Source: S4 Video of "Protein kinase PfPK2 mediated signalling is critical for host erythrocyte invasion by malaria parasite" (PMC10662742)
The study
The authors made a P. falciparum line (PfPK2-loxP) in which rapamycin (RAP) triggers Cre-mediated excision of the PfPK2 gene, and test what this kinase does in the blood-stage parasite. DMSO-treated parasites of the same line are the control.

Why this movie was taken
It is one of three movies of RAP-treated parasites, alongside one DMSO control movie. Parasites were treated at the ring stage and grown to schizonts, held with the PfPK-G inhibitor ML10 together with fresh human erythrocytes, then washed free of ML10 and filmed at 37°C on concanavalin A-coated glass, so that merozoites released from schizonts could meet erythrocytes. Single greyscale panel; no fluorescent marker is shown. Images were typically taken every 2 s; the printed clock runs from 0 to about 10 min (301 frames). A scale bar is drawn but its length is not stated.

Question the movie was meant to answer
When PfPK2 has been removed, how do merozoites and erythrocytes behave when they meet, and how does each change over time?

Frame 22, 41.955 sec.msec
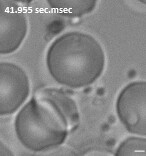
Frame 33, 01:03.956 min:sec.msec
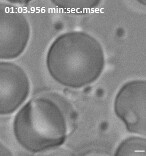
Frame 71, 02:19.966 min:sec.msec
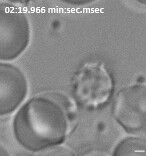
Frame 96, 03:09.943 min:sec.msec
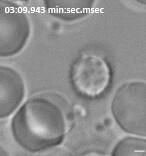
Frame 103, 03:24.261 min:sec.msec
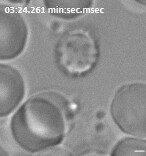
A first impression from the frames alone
Ring-like feature retained where a merozoite-sized body had been held. Seen: a pale body holds its place at the margin from about 0:30, a crease and notch form there, the cell crenates and recovers, and a rounded feature about a fifth of the cell's diameter lies near that spot from about 4:40 into the last minute. It returns after focus changes. Inference: this could be a successful entry in the RAP condition, through residual PfPK2, escape from excision or a PfPK2-independent route. A surface-bound merozoite or membrane relief could look the same.

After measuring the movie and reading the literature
Probable parasite entry despite kinase-removal treatment
In one film of malaria parasites treated to remove the kinase PfPK2, one red cell holds a parasite-sized body, crinkles briefly, recovers and keeps a faint ring-like mark near that place, which may well be one of the entries that the paper itself counts as still happening, although the film cannot prove entry.

First, what failed. Proof of entry needs a DNA or membrane signal, depth, or follow-up, and this single greyscale plane has none. The one image test with controls, a ring template, looked good against two neighbouring cells, but an uncontacted erythrocyte in the DMSO film scored as high as 0.93. A closed-ring test was clearly positive in only 2 of 12 windows, and simple contrast did not exceed central pallor in part of the film. The case therefore rests on what is seen, in one cell of one RAP film.

What is seen is clear. From about 0:30 a round pale disc, about a fifth of the cell's diameter, holds still at the lower-left margin of the right-hand erythrocyte. A crease crosses it at about 0:48 and a notch forms beside it. The cell crenates from about 1:10-1:20, strongly for about a minute, and is smooth by about 2:30. A pale patch remains at that margin, and from about 4:36 a faint ring or horseshoe is seen to the end, through two focus jumps. The body cannot be followed through the crenated phase, so the link is by place. A second, often stronger, rounded feature sits at the upper-left margin, where only brief contacts were seen. It may be a second parasite or a warning that membrane relief can look like this.

Entry remains the best single reading, at about 55%. The DMSO film, labelled an invasion by the authors, runs through the same steps by eye. Timing is near published values, and quick recovery is unlike many RON2- or R1-blocked cells. The two other RAP films do not show the whole sequence, although one half-visible cell in S2 becomes scalloped and partly smooths. Surface embedding and membrane relief share most of the rest.

Entry would hardly be news. The paper does not show this cell in Fig 4Ad, but it counts about 40% invasion per attachment and about a third normal echinocytosis after RAP. New rings still form, AMA1 is abnormal in only part of the parasites, and the text says a few parasites enter and fail to mature. Why this merozoite might have entered is untested: bulk blot and PCR show strong depletion, but nothing gives this schizont's genotype. What is left is one probable, unillustrated example of an outcome the paper already plots.

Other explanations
1. Merozoite embedded or bound at the surface, with echinocytosis but no sealed entry (about 22%). For: blocked merozoites can embed and trigger echinocytosis; in S3 a bright body stays on one cell for minutes. Against: the S3 body stays a compact bright spot without crenation and recovery (1 cell only); here the disc gives way to a faint ring within the cell outline and recovery is quick.
2. Membrane relief or scar left by crenation or by a merozoite that left (about 20%). For: the second, often stronger, upper-left feature where only brief contacts and dents were seen at frames 12-15; no image test separates the lower mark from ordinary relief. Against: it lies near the disc's place, has a dark centre by eye, and lasts over 5 min. The second feature could itself be a second entry.
3. Focus or display artefact (about 3%). Against: stationary in the cell over many frames and at several focus settings; no frozen frames, smallest frame difference 4.0 grey levels.

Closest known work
Nearest: PMC10662742 (source, opened): same event class as counts. Left as new: only that this uncaptioned cell in S4 Video is a probable example.
PMC4344246 (Weiss 2015, opened): same order of deformation, entry, echinocytosis and recovery. Under RON2/R1 block, echinocytes often fail to recover quickly; a few RON2-peptide-treated or AMA1-depleted merozoites penetrate but do not become rings, with delayed recovery. It differs because this cell recovers fast and keeps a ring-like mark; no PfPK2.
PMC8206130 (Geoghegan 2021, opened): light-sheet films of entry, vacuole formation and echinocytosis; blocked merozoites cause echinocytosis without entry, and an erythrocyte with two parasites is shown. It has the membrane signal this movie lacks.
PMC8184214 (CD55, opened): when CD55 is blocked, merozoites that still succeed have normal timing. Same kind of residual success, different factor.
PMC12116788 (2025, opened): merozoites become amoeboid within minutes of entry and interconvert with spherical forms, so a changing outline by 4-10 min is plausible.

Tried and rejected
- Ring template: looked supportive against two neighbours but an uncontacted DMSO erythrocyte reached 0.93 and the central cell's frames 1-4 average 0.80, and the DMSO invaded cell's best match was not shown to be at its parasite; withdrawn as evidence.
- Strict eight-sector closed-ring score: clearly positive in 2 of 12 windows, and it fired on fold edges in left cells.
- DoG contrast: does not exceed the edge of central pallor in frames 145-204.
- Split-half correlation: high in controls too, so it shows stability only.
- Automatic tracking of the pale patch, frames 62-146: jumped to central pallor; rejected.
- Circle fits after the cell leaves the right edge use a partial arc and some failed (frame 180); positions approximate.
- DMSO relief SD is affected by that cell's permanent fold, so durations were not compared.
- My first statement that both other RAP movies lack crenation and recovery was too wide: the left cell in S2 is scalloped and partly smooths.
- No pre-contact baseline of the same cell: merozoites lie over it from frame 1.

